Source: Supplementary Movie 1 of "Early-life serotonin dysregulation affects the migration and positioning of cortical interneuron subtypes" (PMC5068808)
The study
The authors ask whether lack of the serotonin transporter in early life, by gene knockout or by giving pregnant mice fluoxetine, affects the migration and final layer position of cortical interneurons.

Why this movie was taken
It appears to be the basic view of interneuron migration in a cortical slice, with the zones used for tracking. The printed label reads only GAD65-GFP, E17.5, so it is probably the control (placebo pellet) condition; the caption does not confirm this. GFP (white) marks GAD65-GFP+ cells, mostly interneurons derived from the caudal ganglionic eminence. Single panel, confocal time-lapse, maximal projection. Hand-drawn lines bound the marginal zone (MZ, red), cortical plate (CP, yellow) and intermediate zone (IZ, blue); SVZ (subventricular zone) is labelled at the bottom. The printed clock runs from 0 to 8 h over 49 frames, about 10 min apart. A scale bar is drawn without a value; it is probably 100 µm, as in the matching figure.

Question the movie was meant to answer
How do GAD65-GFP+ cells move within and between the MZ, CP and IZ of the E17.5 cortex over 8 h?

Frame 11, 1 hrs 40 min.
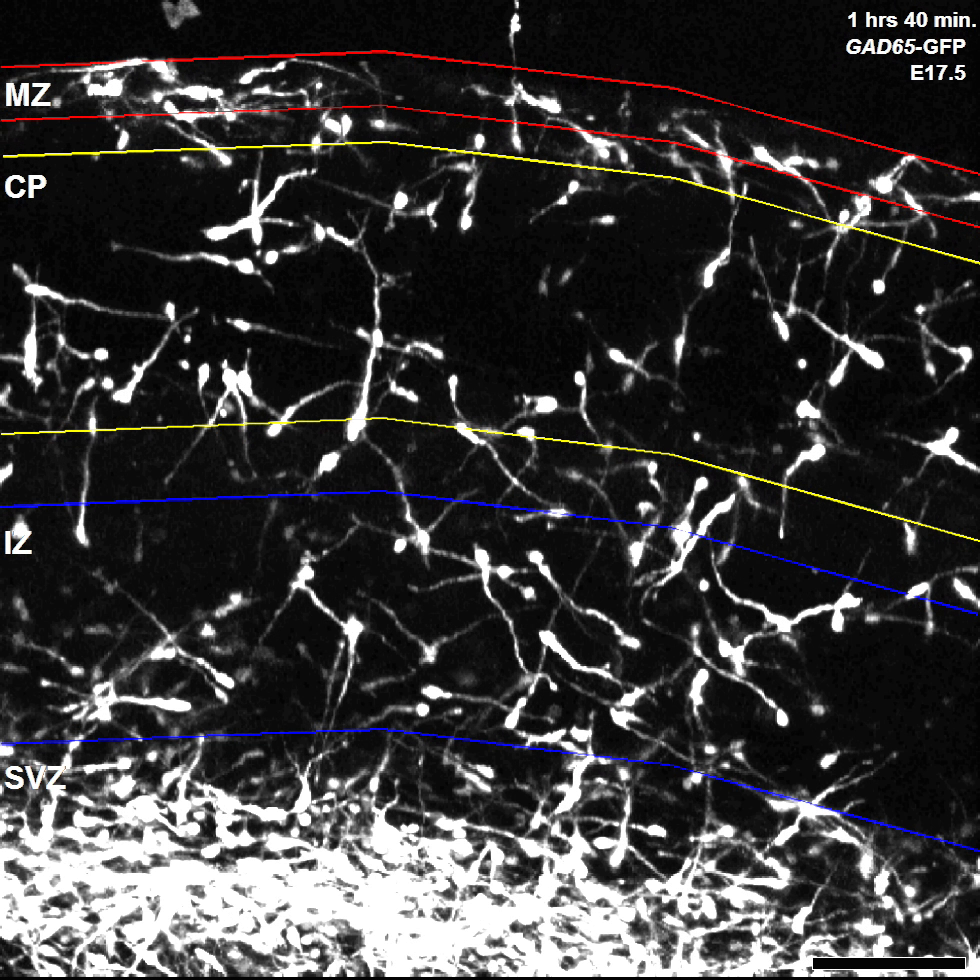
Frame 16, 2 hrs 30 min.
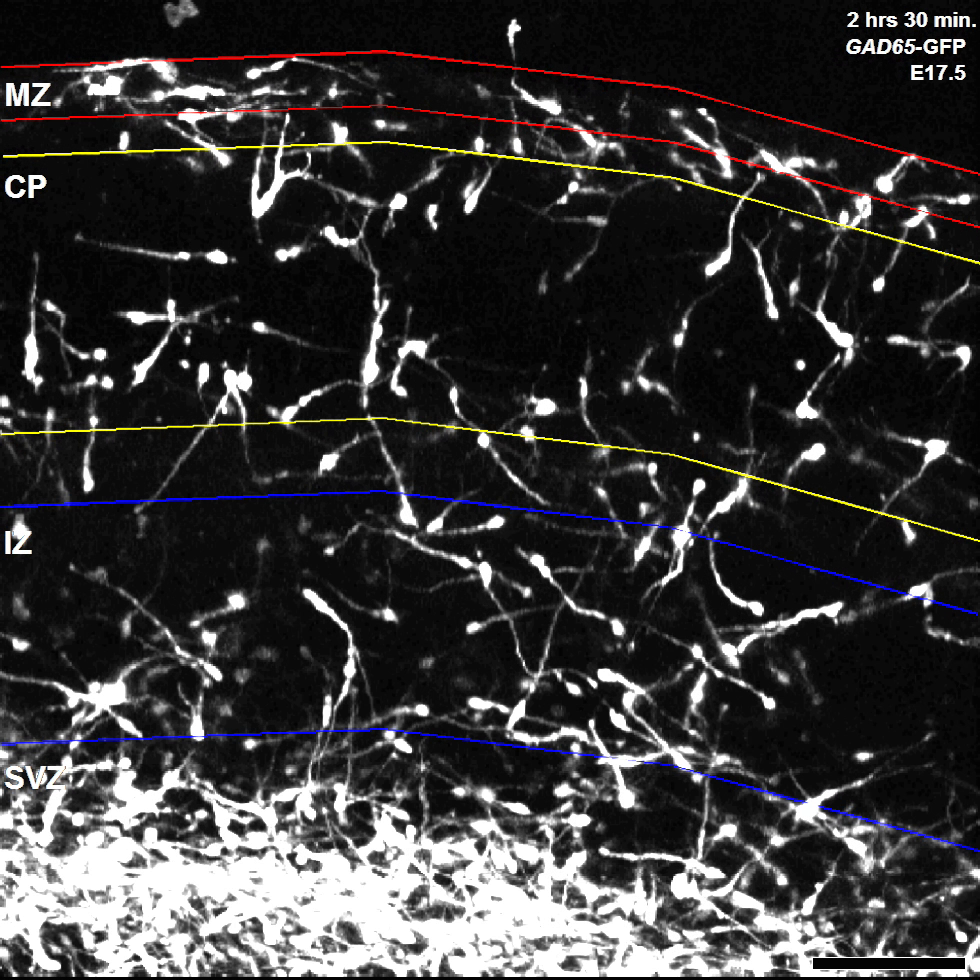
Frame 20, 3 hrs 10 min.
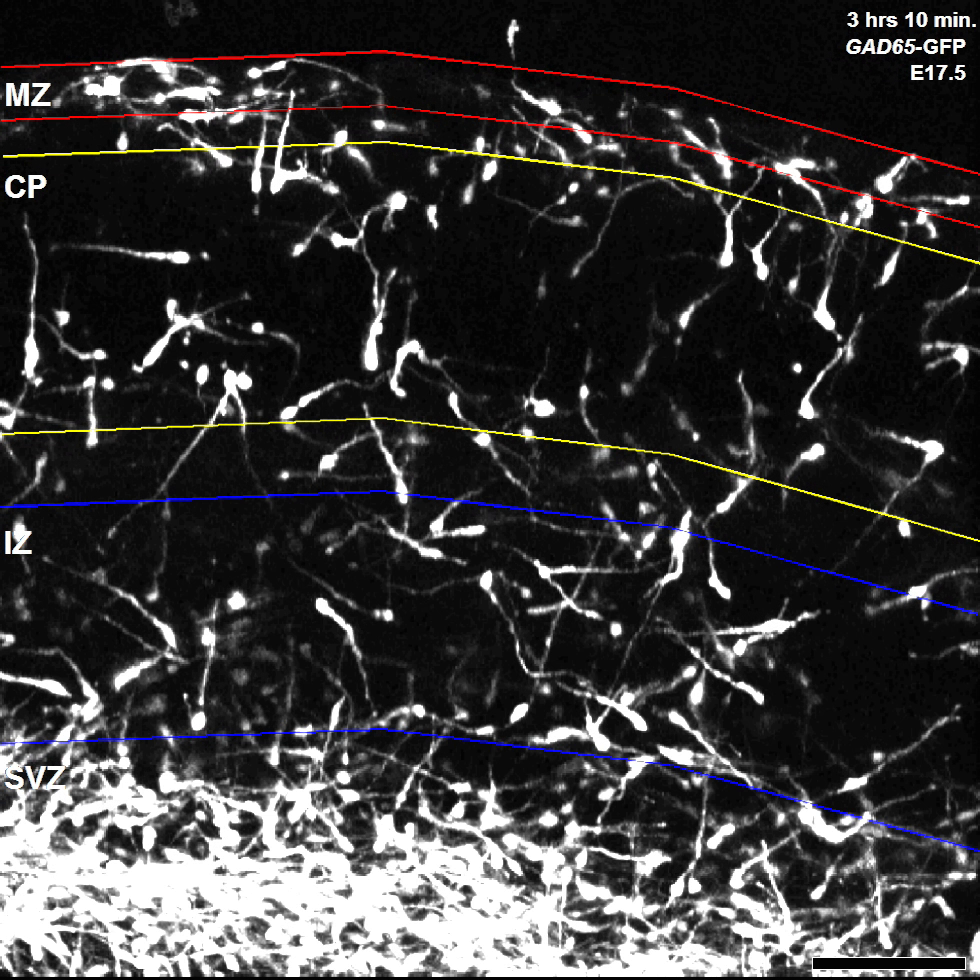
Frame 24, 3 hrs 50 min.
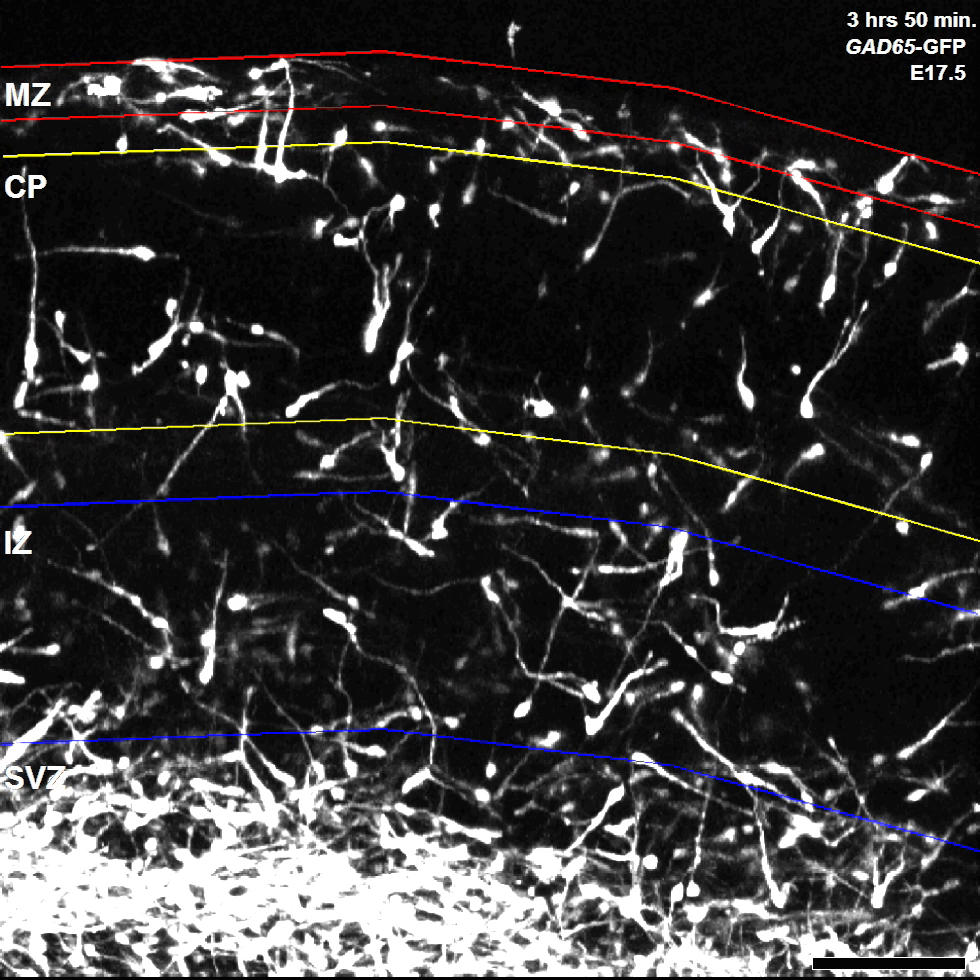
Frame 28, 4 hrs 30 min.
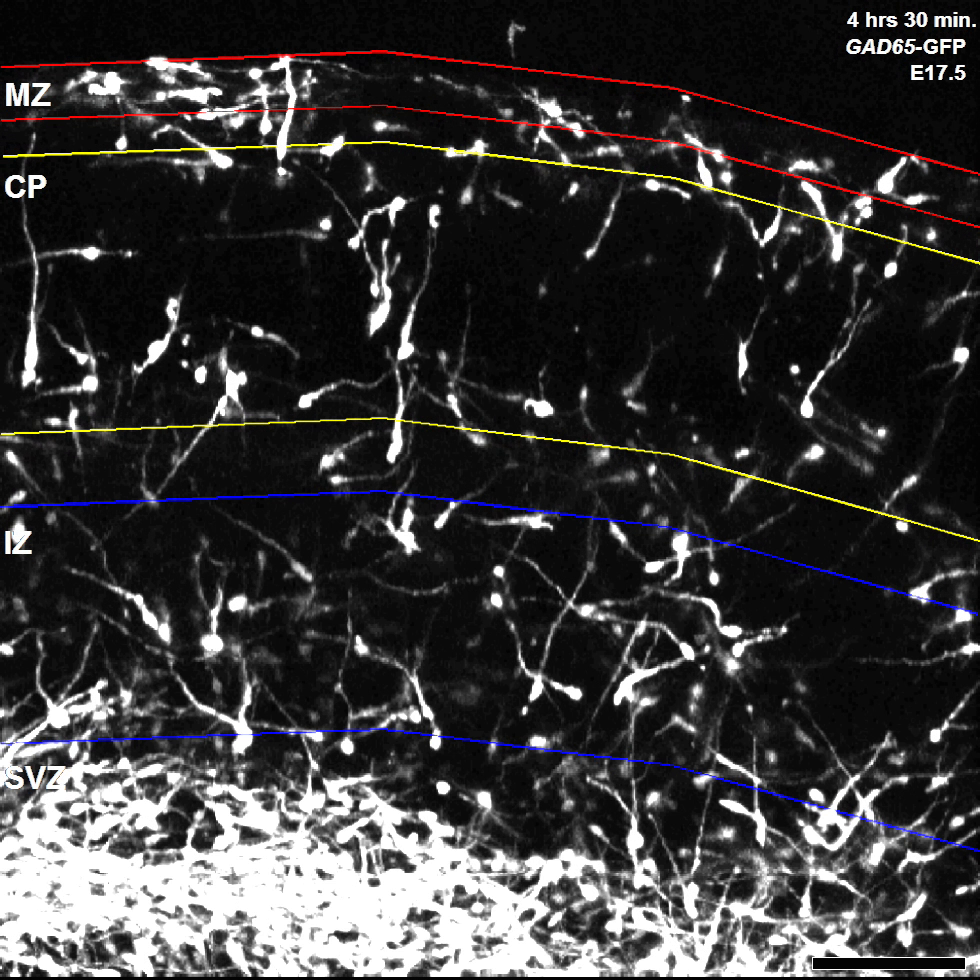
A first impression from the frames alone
A fixed bend point in the deep IZ persists for hours while different cells use it. Seen: from about 1 h 40 min to about 6 h 20 min, processes bend or meet at nearly the same place in the deep IZ, while the somata around it change. A V- or L-shaped path with its corner there recurs at 2 h 30 min, 3 h 10 min, 3 h 50 min, 4 h 30 min and 5 h 20 min. Note 7 describes two cells meeting at a bend, but not that the corner stays in place for hours. Inference: the corner may be a fixed feature of the tissue, such as a radial fibre crossing an axon bundle or a vessel branch, so some turns may be set by the scaffold rather than by a fresh choice of each cell. Projection could place processes from different depths on one point.

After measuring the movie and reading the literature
One migration crossing, three cells, one sharp turn
A point in the deep part of an embryonic mouse brain slice keeps its V shape for over five hours, but this is common in the slice and comes mainly from the long leading arms of two slow neurons; of three cell bodies that passed through, only one turned sharply, so a fixed signpost in the tissue is not shown.

Three tests the scaffold idea needs could not be run: clustering of turning sites, depth, and labels for fibres or vessels. The tests that could be run mostly went against it.

What is seen: a V in the deep intermediate zone at x=535, y=678. The leading process of an upper-left cell (L) reaches this spot at frame 4; the V stays within about 3 px through frame 36, then loosens and is lost by frames 43-44. Drift is about 2 px. The left arm and corner are L's leading process; L's soma reaches the corner only at frames 41-43. The right arm is the leading process of R, whose soma waits at lower left until frame 27, passes at frame 28 and climbs. A third cell, C3, comes from the lower right, passes about frames 33-36 and rises parallel to R. So the reader is right that different cells use the spot: three somata. But only one of the three turns sharply, about 90 degrees, with its corner 7-9 um from R's path. L's process bent there for a time, yet L's soma went nearly straight. A second candidate, near (350,635), is short-lived.

Is a lasting corner special? The same template test at 51 other sites finds 10 just as stable, although sites bright in every frame are about 2%. Maximum soma visits do not beat shifted tracks (p=0.12), though sites with three or more visits are slightly over-represented. Across the whole slice, vacated pixels are re-occupied 1.20 times as often as pixels to the side (1.11-1.30), against 2.02 for an implanted repeat. This excess lies in the left half (1.30); the half containing this point shows 1.09 (0.95-1.23). Movie 3 gives 1.10 without a peak at zero shift, Movie 4 gives 0.86. Return of the same cell is not excluded. Movie 2 looks like the same slice.

The best account is ordinary: two slow cells' anchored processes cross, and one further cell turns there. Why C3 turned is untested; a hidden fibre, R's process, or overlap of different depths (earlier protocol: 50-um stacks) all remain possible. The source paper measures speed and zone switching, and Fig. 1b draws this slice's crossing tracks without analysing turns. Interneurons turning at and climbing radial glia is published (PMC1950908); what is left as new is one three-cell crossing. The z-stack with glial, axonal and vessel labels would decide.

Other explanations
(a) About 12%: unlabelled fixed scaffold (radial fibre, axon bundle, vessel). For: R and C3 rise in parallel; over the whole main-movie IZ, vacated pixels are re-occupied more than pixels 20-80 px to the side (0.308 against about 0.256, ratio 1.20, 1.11-1.30), also with a 16-frame dark gap (1.22, 1.06-1.46); an implanted repeat in half the field gives 2.02, so the test can see re-use. Against: the excess is in the left half (1.30, 1.18-1.45), not the right half with this point (1.09, 0.95-1.23); no clear repeat in Movies 3 and 4; routes are not turns; return of the same cell is not excluded; no scaffold label.
(b) About 13%: C3 guided by R's GFP+ leading process. For: its tip grew beside R's process (frames 26-34) and its soma followed R's by about 5 frames. Against: processes stay about 10 px apart, n=1, contact in depth unknown.
(c) About 5% as the whole account, but may contribute to all: L, R and C3 lie at different depths; the group's earlier method used 50-um stacks, 3-um steps.
(d) Drift, splice or drawn-line artefact: rejected.

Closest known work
Nearest: PMC1950908 (opened by passages): interneurons and radial glia imaged together; some interneurons turn from tangential to radial on contacting glia, climb the fibre, pass, or turn back. Same: sharp turn and ascent in slice. Differs: glia labelled; the passages read do not describe several interneurons at one corner over hours. Left as new here: only the single three-cell crossing.
PMC5167520 (opened by passages): thalamocortical axons needed for the tangential-to-radial switch; turning by cycles of leading-process branching.
PMC4522564 (opened by passages): MGE cells in culture transiently migrate along each other on N-cadherin/laminin; supports rival (b) in principle.
PMC4263148 (opened by passages): same group and GAD65-GFP slice method; zone entry and speed.
PMC5799810, PMC5998991, PMC7229000 (abstract openings only): vessels as support or cues for interneurons.

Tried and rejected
NEEDED BUT NOT RUN: clustering of turning sites (automatic tracks too poor in the crowded IZ); depth (only projections available); scaffold labels (none).
CAME OUT AGAINST: stable-template rarity (10 of 51 other sites as stable); maximum soma visits (p=0.12); right-half path re-use (1.09, 0.95-1.23); Movie 4 re-use 0.86; Movie 3 soma visits, no excess.
MIXED: main-movie sites with >=3 visits 4.0% against 3.2% (p=0.037), >=4 1.6% against 1.0% (p=0.013), >=2 p=0.09; the two near-stationary tracks at the point mix cells, so low weight. Movie 4 maximum visits 6 (p=0.023) on 18 tracks, no excess in site fractions. Movie 3 re-use 1.10 (1.02-1.15), but a 10-px shift is higher (0.361) than zero (0.350). 200-px crops of the main movie give 1.17-1.46, 3 of 5 intervals above 1, so crops as narrow as the other movies can show re-use, but not reliably.
REJECTED: drift or splice; second site near (350,635).

